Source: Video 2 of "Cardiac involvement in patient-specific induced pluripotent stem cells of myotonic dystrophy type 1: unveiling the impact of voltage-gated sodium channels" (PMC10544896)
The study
The authors make heart muscle cells from human induced pluripotent stem cells of two men with myotonic dystrophy type 1 (DM1, a CTG repeat expansion in DMPK) and a healthy control, and compare their electrical activity and calcium handling. Retinoic acid during differentiation directs cells towards an atrial type; otherwise the protocol is ventricular.

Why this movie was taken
To view electrical activity across a whole cell sheet. It should show an atrial monolayer of line DM1-1640 (1639 repeats, 30-year-old patient), about day 30, on a 12-mm coverslip at 37 °C. Voltage was imaged with the dye RH 237 at 500 camera frames per second. The single round panel is an action potential phase map: colours code phase in the action potential cycle, not calcium or a protein; no colour key is given. The activity is described as spontaneous. The printed clock runs from 0 to 1.998 s (camera frames 1 to 1000 of 6000). No scale bar.

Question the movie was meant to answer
How does electrical activity travel across this monolayer over time, and is the pattern organised or not?

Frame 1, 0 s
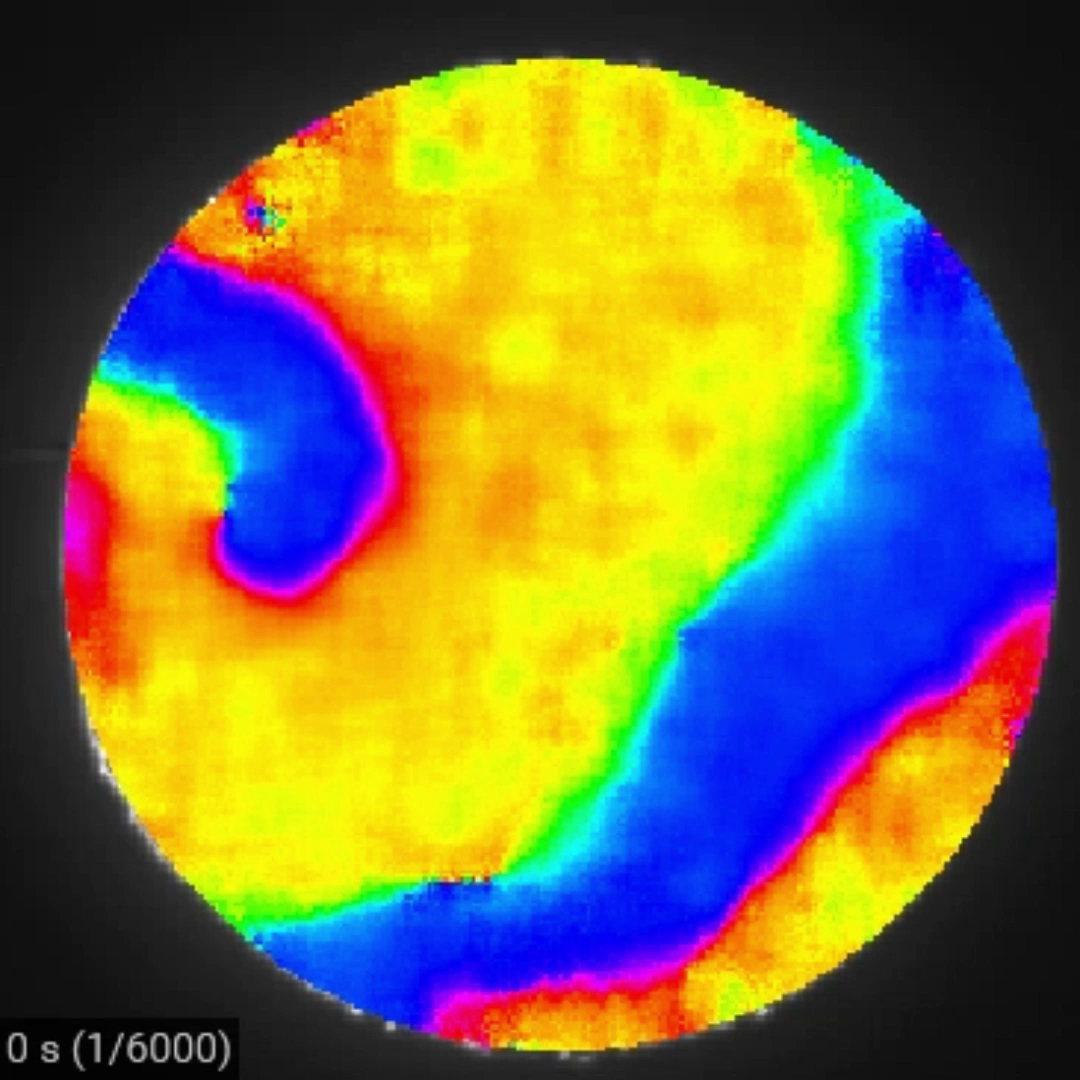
This is a sheet of atrial-type heart muscle cells made from the stem cells of a man with DM1. In such sheets, gap junctions pass depolarising current from cell to cell: sodium and calcium channels drive each upstroke, potassium currents repolarise the membrane, and a refractory period normally keeps a wave from turning back. A pacemaker site would send out waves that cross the sheet and end at its margin. RH 237 reports membrane voltage, here converted into the cycle phase of each region, to test whether conduction is organised.

The sheet already holds several phases at once, a pattern that suggests re-entry. Near one margin an excitation band curls and ends inside the tissue, and the phases of the cycle converge around its tip, as expected at the pivot of a spiral wave. A second, longer band crosses the opposite side, probably an earlier turn's wave. Each band has a sharp border facing away from the pivot and a more graded one behind, probably upstroke and recovery, which would mean outward travel; without a colour key this is inference. Much of the tissue between shares a similar phase, so activity looks abnormal but ordered. One frame cannot prove rotation; the tip must be seen to circle. Nor can it tie the pattern to DM1.

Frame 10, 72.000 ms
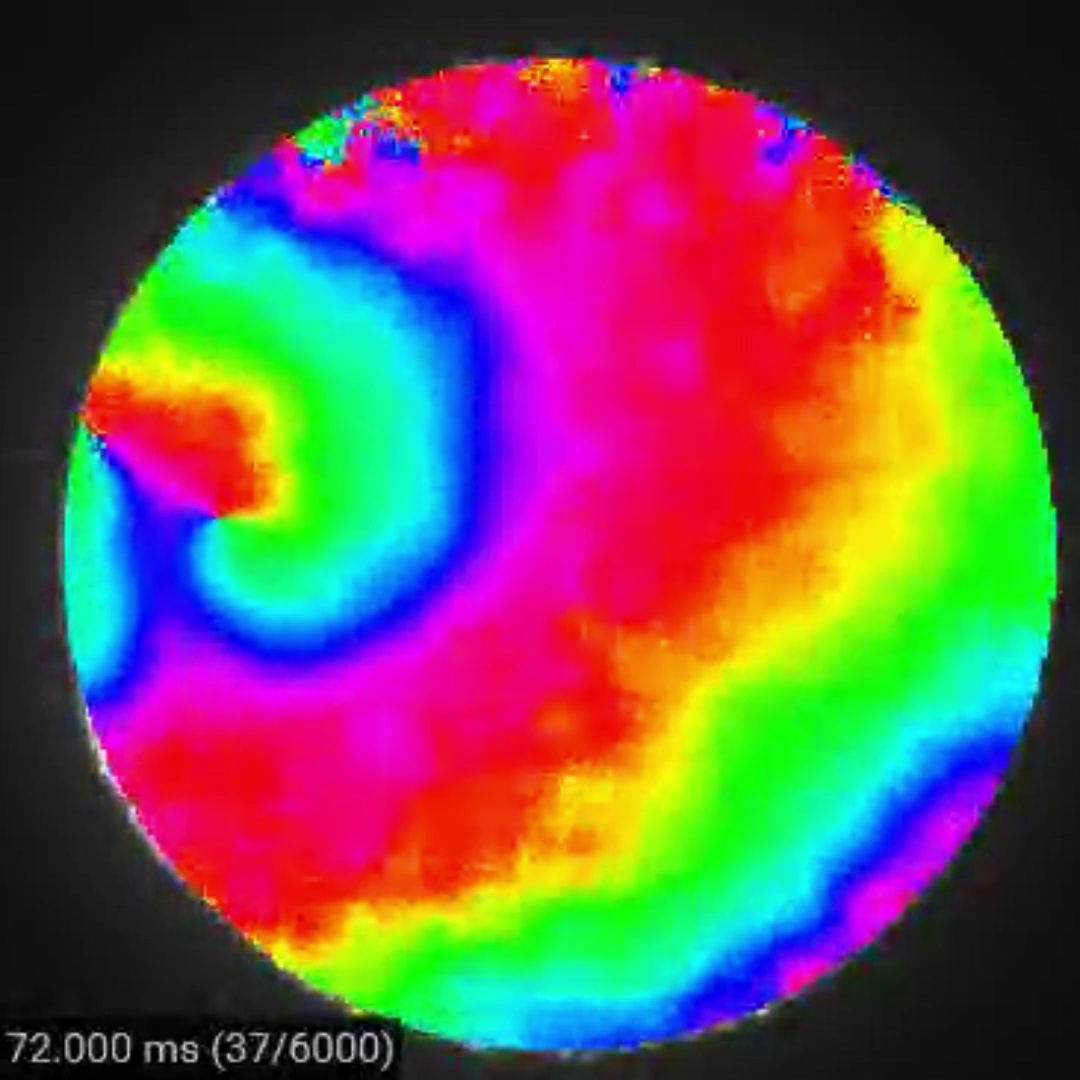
The wave is now propagating outward, as the earlier notes inferred. The inner band's front advances about 1 mm into the tissue ahead, while the outer wave pushes its unexcited strip toward the far margin and recovery follows behind. If the disc spans the full 12 mm, conduction is only about 1.5–2 cm/s, which is slow for cardiac tissue; weak coupling, limited sodium current or incomplete recovery could all be responsible.

The inner tip stays almost in place but hooks clockwise, toward the margin, well short of a full turn. A small patch at that margin has also advanced in phase and grown inward, and its front now joins the one at the tip. Together they face a pocket of tissue that probably has recovered, so excitation may re-enter there. The patch could be a focus or a second, counter-rotating arm. The opening frame's sharp borders have become graded, probably a phase-calculation effect at the recording's start, so direction rests on movement.

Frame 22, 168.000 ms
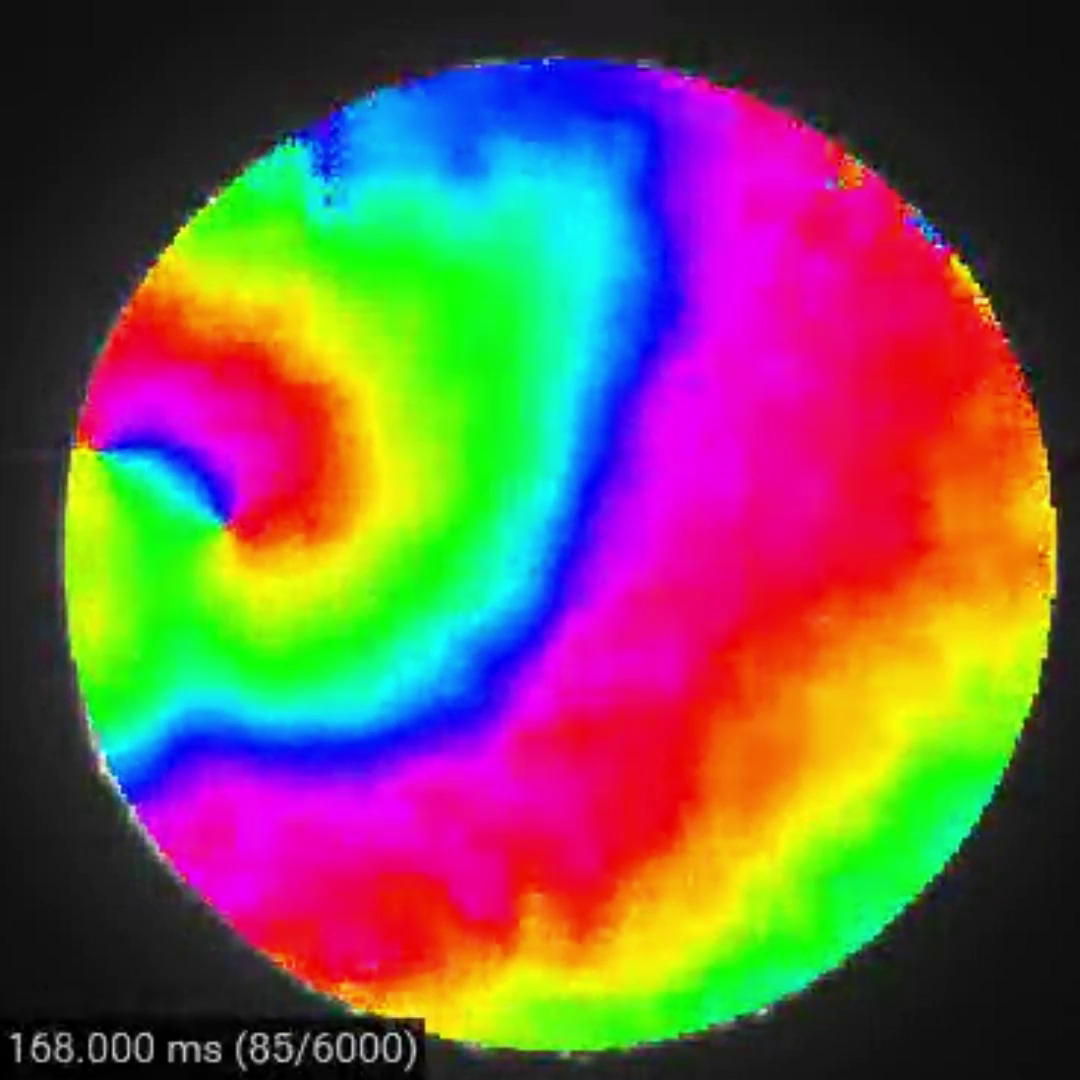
The wave is now turning about its tip, strong support for re-entry. The tip stays almost in place while the front close to it, and the recovery zone behind, swing roughly a quarter turn clockwise. Farther from the tip, the front aimed back into the pocket barely advances, and the phase gradient across it steepens; the pocket cells meanwhile move on in phase, probably to near-complete repolarisation. Perhaps the front is waiting for their sodium channels to recover, though curvature or weak coupling could also slow it.

The marginal patch has fused with the outward wave into one front reaching the margin. A second convergence of phases, turning the opposite way, sits about 0.3–0.5 mm from the margin where the pocket front ends. That fits a counter-rotating arm, as in figure-of-eight re-entry, but a marginal focus blocked on one side would make the same pattern: the marginal cells had led, and excitation spread inward from them.

Elsewhere conduction is already uneven if the disc is 12 mm: the new front sweeps at nearly 3 cm/s through the tissue beyond the pocket, but at only about 1.3–1.4 cm/s toward the centre and on the opposite side. The older wave's front has ended at the far margin, leaving its recovering tail. A full turn is not yet shown.

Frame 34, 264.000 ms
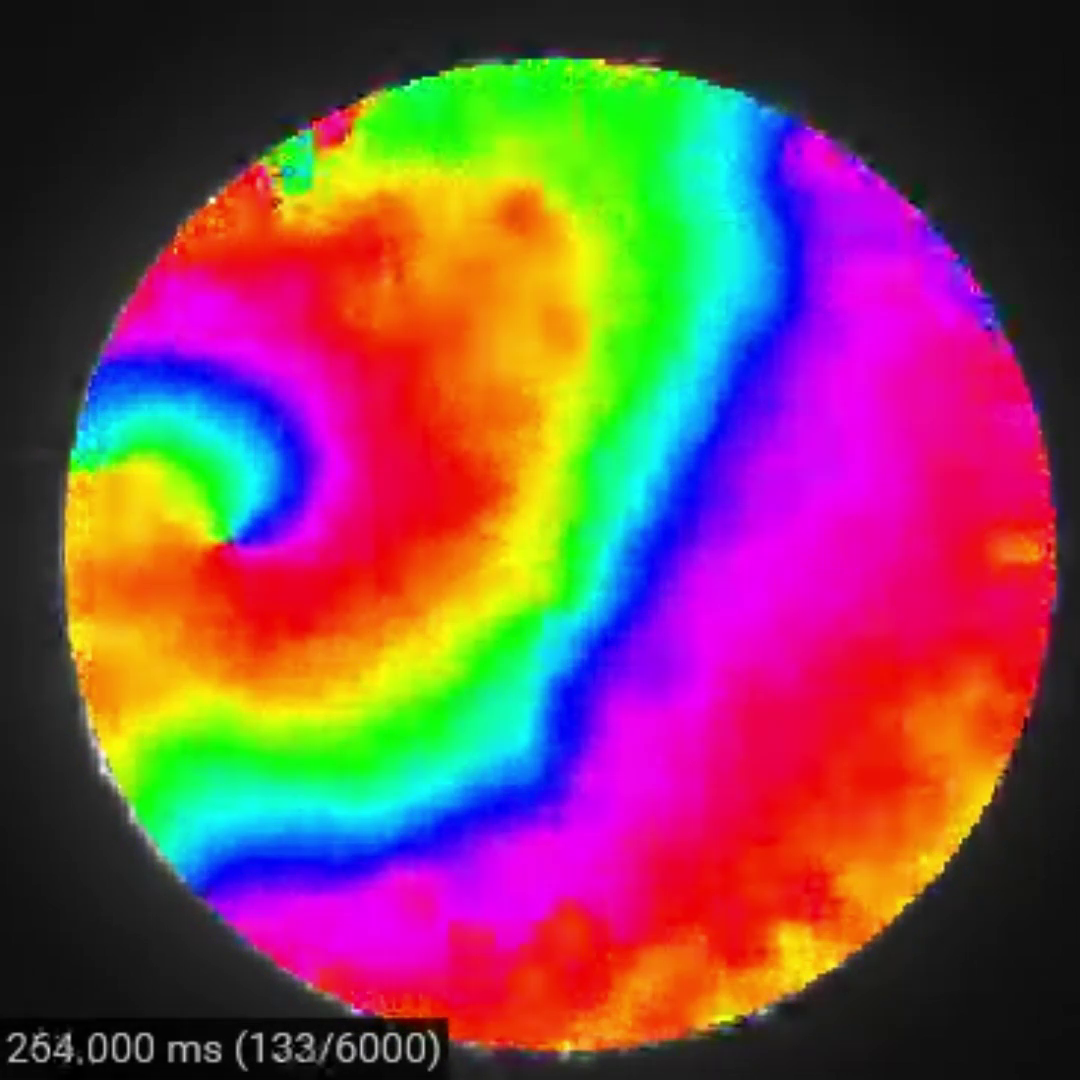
The wave has now re-entered: the stalled front breaks out through the pocket and re-excites cells that were still recovering at 168 ms. It bows into an arc and advances about 1 mm (about 1 cm/s on the 12-mm assumption), while its attachment to the nearly stationary tip swings clockwise by just over a quarter turn, about as far as in the previous interval. The breakout is what would be expected if the front had been waiting for sodium channels to recover, though its tight curvature probably still slows it and the map cannot show channel recovery.

The phase convergence at the margin has disappeared, and the front now simply ends there. The counter-rotating arm proposed earlier was therefore at most transient; a single spiral fits better.

The outer front keeps moving outward at about 1.1–1.5 cm/s, with a small dent where conduction lags locally. The two fronts are some 4–5 mm apart, predicting that the second will follow the first by about 0.3 s. Slow conduction probably shortens the wavelength enough for re-entry to fit in this sheet. A full turn is still unseen.

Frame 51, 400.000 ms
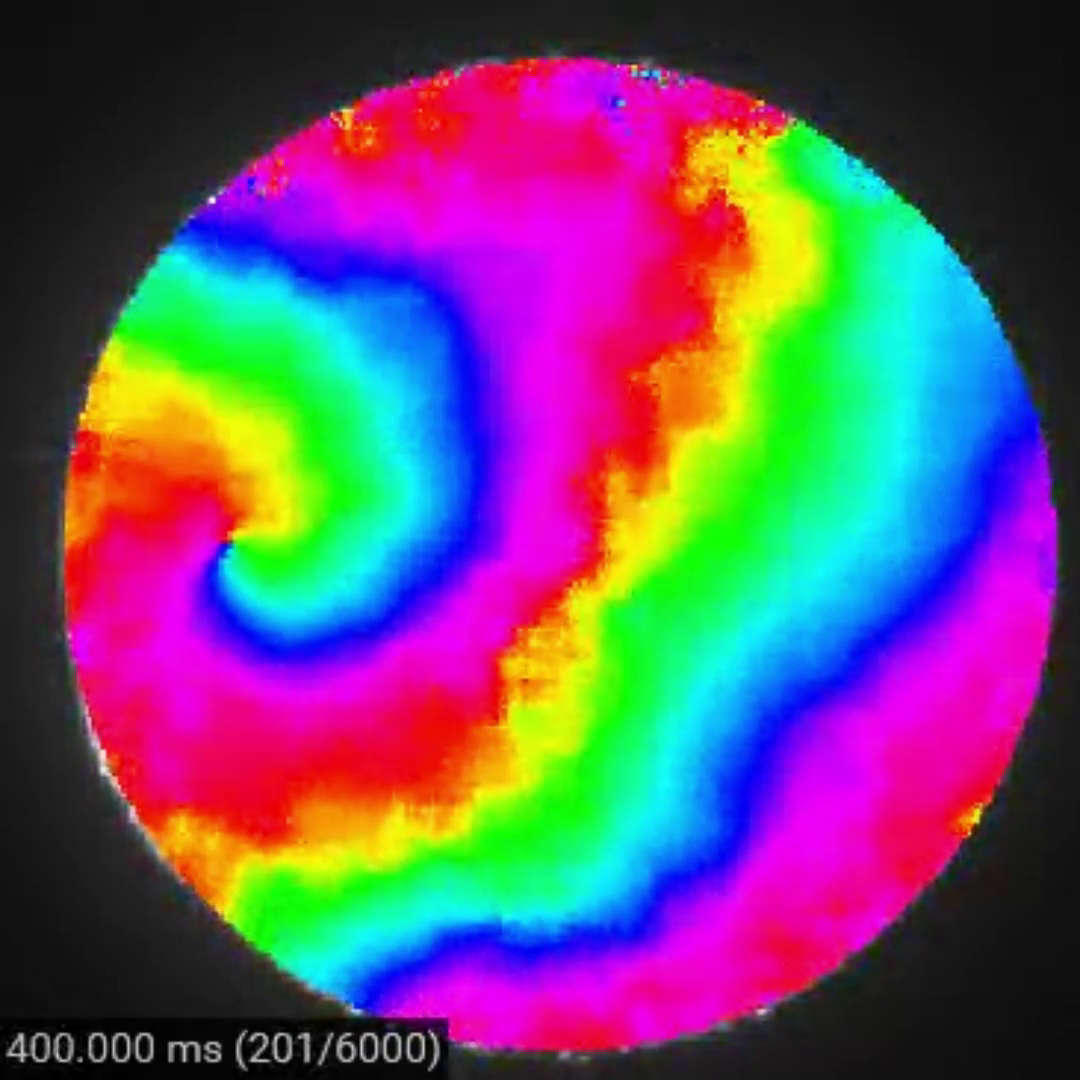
The spiral wave is now sweeping around its pivot to the opposite side and closing its first circuit. The front leaves the tip roughly a third of a turn further clockwise, while the tip barely shifts. Such a fixed tip could mean a stable core or one anchored to poorly coupled cells; the map cannot separate them.

Beyond the tip, the inner front stands close to where its predecessor stood at 72 ms, so the same cells are firing again about 0.33 s later, as the spacing of the fronts predicted; right at the tip it has not yet hooked as far. The marginal cells' early excitation probably shortened this circuit, by starting a front into the pocket before the main arm arrived.

The inner front advances about 2 mm, accelerating from roughly 1.2 to 1.9 cm/s if the disc is 12 mm. This fits a less curved front, which must excite fewer cells ahead per active cell, meeting tissue that has had longer to recover. The band of active tissue behind it widens too, as expected when conduction speeds up. The outer front travels about 2.5 mm and ends where it meets the margin, still crossing the remaining far strip.

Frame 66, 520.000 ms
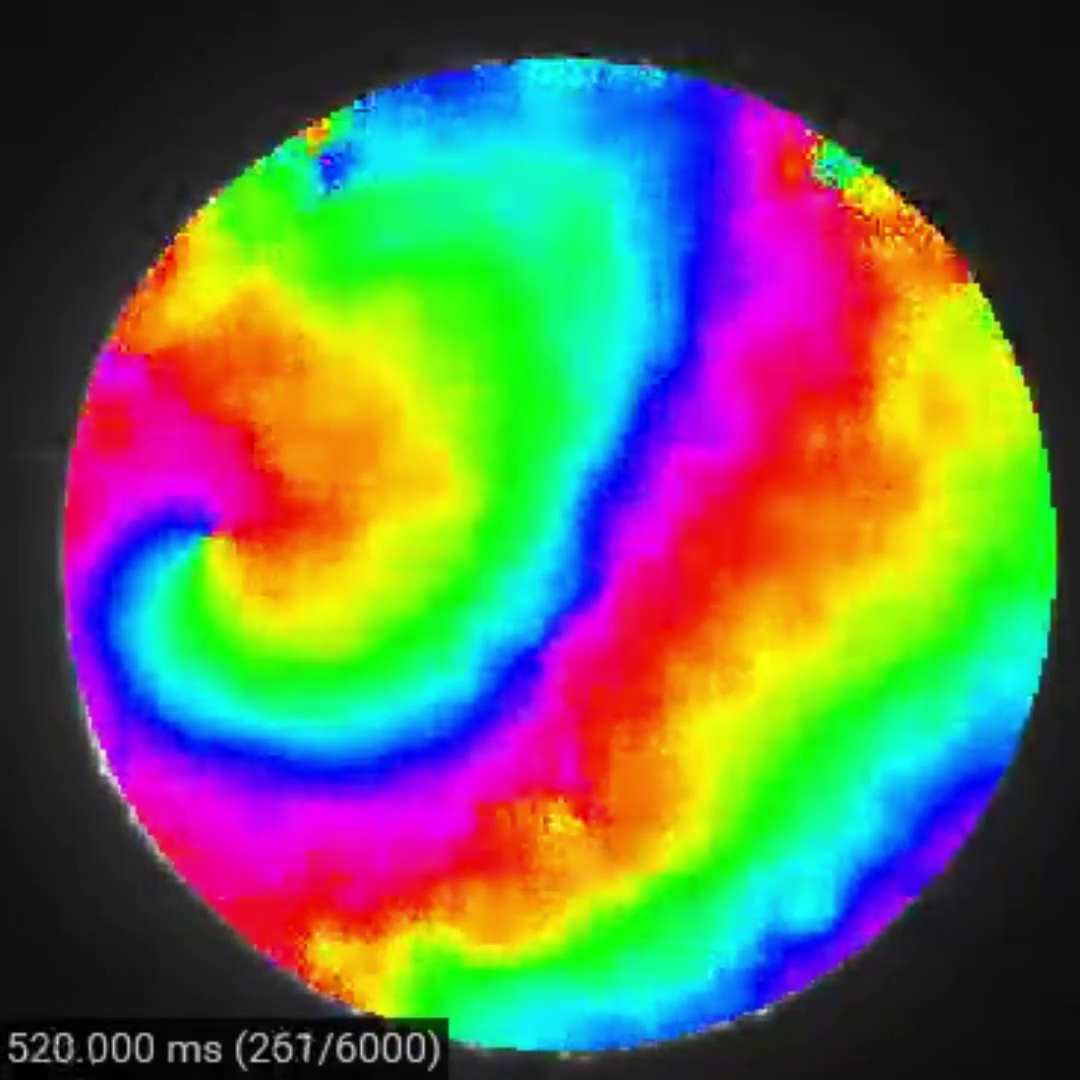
The spiral wave keeps turning about a nearly fixed pivot. Next to the tip, the front swings just over another quarter turn clockwise in 120 ms and now faces the marginal pocket again. Together with the previous turn, this pace gives a cycle near 0.43 s, so the present circuit is running longer than the 0.33 s that separated the last two waves, probably because excitation now has to travel the whole way round, with no early-firing marginal cells to shorten the path. The pocket cells have moved on to a late phase, so they are probably recovering excitability; whether the front crosses them promptly or stalls again will test this.

Away from the tip, conduction is uneven. On the 12-mm assumption, the inner front covers over 2 mm on the side beyond the pocket, sweeping through to the margin there, but only about 1.3–1.5 mm toward the centre and on the opposite side (2–2.8 versus about 1.2 cm/s). Local differences in coupling, cell alignment or recovery could explain this. The outer wave has excited nearly all the far strip and is running out of tissue at the margin, while the inner arm follows as its successor.

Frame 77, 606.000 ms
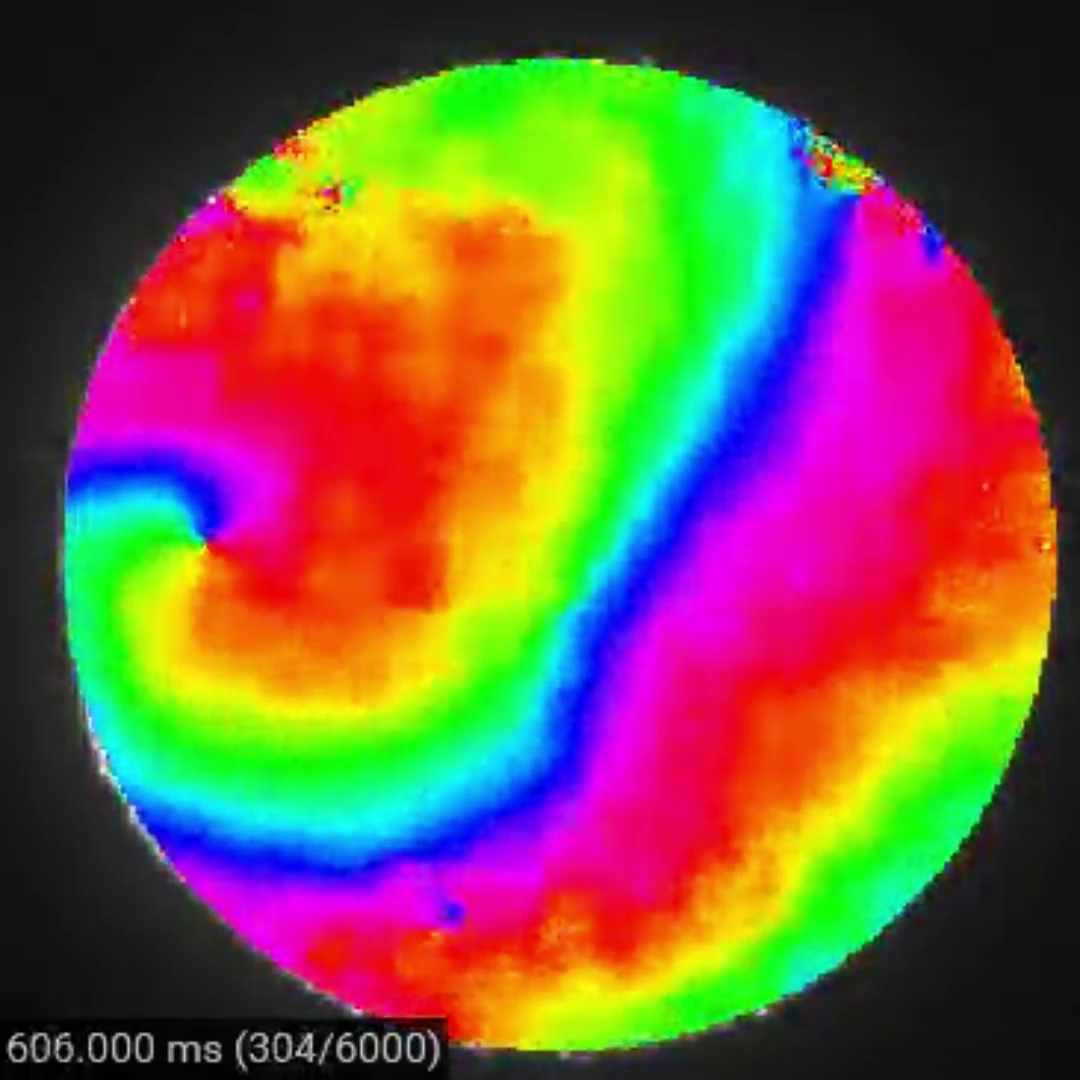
The spiral wave has come round to the pocket again, a full turn since its front first faced these cells at 168 ms. Next to the nearly fixed tip, the front swings about a sixth of a turn further clockwise. The circuit has taken about 0.43 s, so the shortened cycle of 0.33 s has not been repeated.

The side of the spiral nearest the pivot runs into the margin and dies there, cutting the continuous front in two. A short arm still joins the tip to the margin and enters the pocket, while the rest travels outward as a detached wave. The previous outer wave has died at the far margin, so each turn appears to shed one wave.

The pocket front moves slowly, about 0.9 cm/s on the 12-mm assumption, but is not blocked. The detached wave covers about 1.6 cm/s on the side beyond the pocket yet only about 1 cm/s near the centre, slightly less than the wave before it managed there. Cells ahead of that lag are already late in their cycle, so poor coupling or alignment seems the main cause, with incomplete recovery after the short cycle a possible small addition; phase does not measure excitability.

